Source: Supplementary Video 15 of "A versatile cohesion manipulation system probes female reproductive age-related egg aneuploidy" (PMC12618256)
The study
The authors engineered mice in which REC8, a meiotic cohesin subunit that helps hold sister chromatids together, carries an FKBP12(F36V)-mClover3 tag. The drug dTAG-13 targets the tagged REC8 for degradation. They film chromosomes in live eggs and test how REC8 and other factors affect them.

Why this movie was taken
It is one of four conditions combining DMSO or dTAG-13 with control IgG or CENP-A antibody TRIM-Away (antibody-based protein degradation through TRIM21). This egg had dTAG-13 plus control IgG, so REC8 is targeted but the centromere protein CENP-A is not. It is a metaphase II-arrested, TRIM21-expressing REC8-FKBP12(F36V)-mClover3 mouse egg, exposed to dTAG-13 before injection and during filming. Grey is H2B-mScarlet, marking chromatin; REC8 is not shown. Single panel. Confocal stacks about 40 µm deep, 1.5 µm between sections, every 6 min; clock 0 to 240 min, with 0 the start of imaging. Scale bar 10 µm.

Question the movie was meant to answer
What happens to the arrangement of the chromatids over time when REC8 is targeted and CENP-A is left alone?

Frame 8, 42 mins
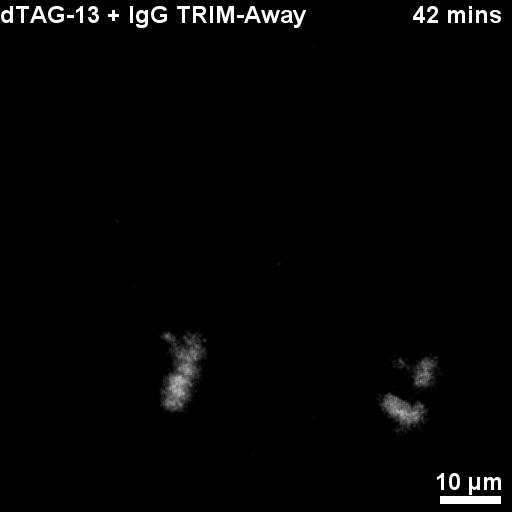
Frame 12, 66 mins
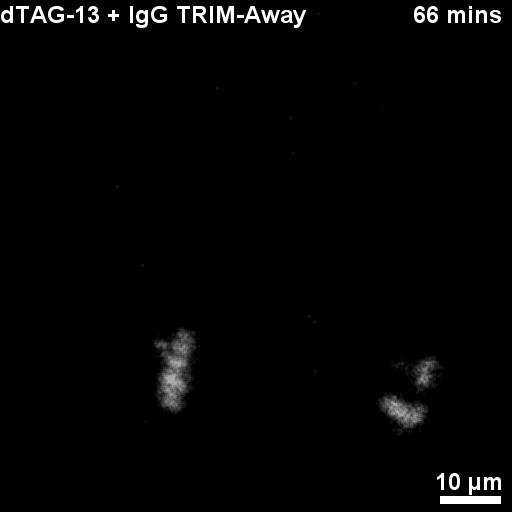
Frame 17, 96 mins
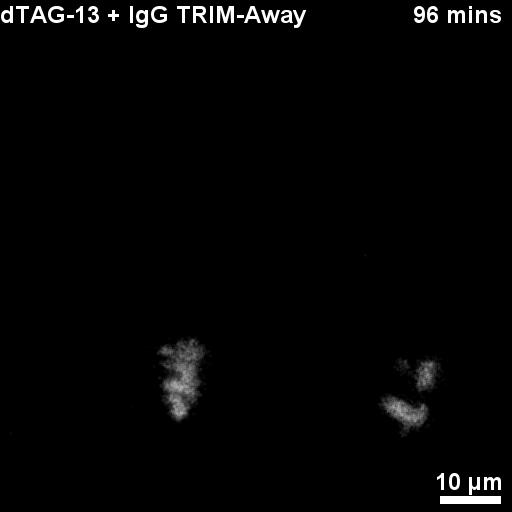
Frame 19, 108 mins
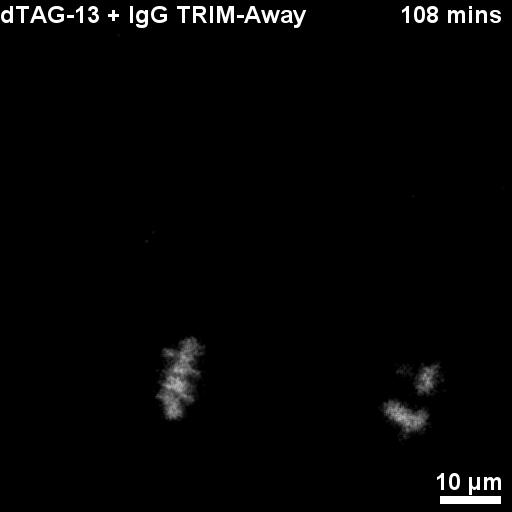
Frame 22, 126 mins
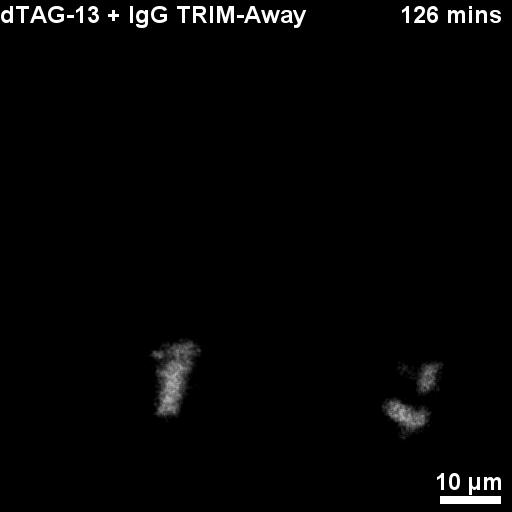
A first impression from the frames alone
The widest knob–plate gap opens by counter-motion: the knob moves out while the plate end swings the other way, so the 'fast out, slow back' asymmetry may depend on the reference frame. Seen in frames: between 72 and 78 min the knob moves away from the polar body, and the neighbouring plate end leans toward it, while the polar body chromatin stays still. By eye in the close-ups, each moves roughly 1.5 µm, so only about half of the added separation is the knob's own travel. By 84 min the knob has come back by more than it went out in the previous 6 min, while the plate end still leans toward the polar body. The notes give nearly 0.5 µm/min outward and 0.2 µm/min back, both measured from the plate midline. Against the polar body, the first step back looks at least as fast as the step out. Inference: the plate end may recoil when the knob's restraint gives way, as would happen if the knob and its neighbours shared microtubules or a chromatin tether. The alternative is a spindle swing that happens to coincide. Either way, the measured asymmetry should not yet be used to argue for different outward and return mechanisms.

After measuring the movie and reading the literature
Loose chromatid and chromosome plate mostly move together
In this egg the widest gap between a loose piece of chromatin and the chromosome plate opened partly because the nearby plate end moved the other way, but this happened in 1 of 7 outward moves and the two otherwise tend to move together, so it looks more like ordinary spindle wobble than recoil, and the 'fast out, slow back' impression depends on the reference point.

What would decide this, 3D tracking against labelled spindle poles, cannot be done: the movie shows only chromatin, in 2D, every 6 minutes, in one egg.

A metaphase II egg treated to degrade REC8 carries a small chromatin knob beside one end of its metaphase plate. The first reader saw the widest gap, at 78 min, open as knob and plate end moved apart, and suspected recoil. The reader also warned that the fast exit and slow return depended on the reference point.

The event is real but smaller than described. Between 72 and 78 min the knob moved 1.77 µm away from the polar body and the adjacent plate end 0.52 µm the other way, while polar body chromatin moved 0.05 µm. The plate end gave about a quarter of the gap, not half. The knob then returned 2.27 µm in one step, more than it had gone out.

Recoil is not supported. Of 7 steps in which the knob moved out relative to the plate middle, the end moved oppositely by more than 0.3 µm in one. In the interval before, knob and end moved out together; in the interval after, both came back. Over 29 steps they correlate positively (r 0.60), and beyond the plate's common motion there is no coupling (partial r -0.02). In two other movies with escaping chromatids, corrected for polar-body motion, chromatid and plate again move together; the plate opposed 2 of 19 and 0 of 11 large outward steps. That matching was automatic and measured the whole plate; an earlier uncorrected local measure gave 7 of 27 and 1 of 12. One DMSO+IgG plate and one DMSO+CENP-A plate swing at their ends by 0.5 µm or more in 47% and 40% of steps, against 38% here. The best account is a weakly held chromatid moving on a wobbling spindle; that cause is inferred, and one coincidence on the largest step leaves recoil possible for that step alone.

The caution on asymmetry holds in this egg. Peak outward and return rates are 0.30 and 0.37 µm/min against the polar body but 0.44 and 0.19 perpendicular to the plate axis; no difference is significant in any of five frames.

The paper's figures for this experiment (Fig. 6, Extended Data Fig. 6) score scattering volume and chromatid number, and I found no trajectories. The nearest work, PMC9858517, tracked loose chromatids in 3D in REC8-reduced eggs and found about 62% returning in controls. What remains is a measurement caveat.

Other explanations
1. Recoil after release of a shared tether or microtubule bundle: about 5%. For: 1 of 7 outward steps. Against: 6 of 7; end keeps moving in the knob's return direction at 14->15; Videos 6 and 16 show positive chromatid-plate correlation after polar-body correction (r 0.47, n 83 and r 0.55, n 46; within 10 µm 0.79 and 0.65). Those use the whole plate centroid, automatic matching, not checked by eye. Cannot be excluded for the single event.
2. Chromosome rearrangement in the plate end, or z movement: about 13%, may add to the favoured explanation. For: shift is 0.4-0.7 µm and varies with definition; knob also moves 1.4 µm up. Against: right edge also shifts (+0.82 µm).
3. Stage drift or splice: below 1%; polar body x moves 0.01-0.07 µm per step in frames 12-16.
4. A genuine outward/return difference hidden by small numbers: not excluded, not supported (p 0.23-0.95).

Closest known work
Nearest: PMC9858517 (opened by passages; Sci Adv 2023). Same: mouse MII eggs with partially degraded Rec8, loose chromatids tracked in 3D at 5 min by displacement from the spindle equator; about 62% of misaligned chromatids returned within 3 h in controls. Differs: no plate-end motion or reference-frame comparison in the passages read. Left as new: only that the speed asymmetry in one egg depends on the frame, plus one coincident plate tilt.
PMC6680117 (opened by passages): 3D chromosome dynamics and rotation of individual chromosomes in mouse MII; no recoil found.
PMC12935310 (opened by passages): human mitosis; says neighbouring kinetochores' dynamics are correlated, hypothesised to be K-fibre cross-linking.
PMC4728446 (abstract only): laser cutting of k-fibres, bridging fibres. PMC5845649 (abstract only). PMC3149067 (abstract only): chromatid scattering in prolonged metaphase.

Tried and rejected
Anticorrelation of knob and plate end across excursions: rejected. Partial correlations given middle, lower end, both: -0.02, +0.37, -0.07. Plate tilt v knob-plate distance change: r 0.06, p 0.77. General fast-out/slow-back asymmetry: not significant in 5 of 5 frames. Recoil in Videos 6 and 16: first uncorrected (7 of 27 and 1 of 12 opposed, local plate), then polar-body-corrected with mutual matching and merge/split steps skipped (2 of 19 and 0 of 11, whole plate). First tracking script failed. Not run: 3D tracking and spindle-pole reference (no data).

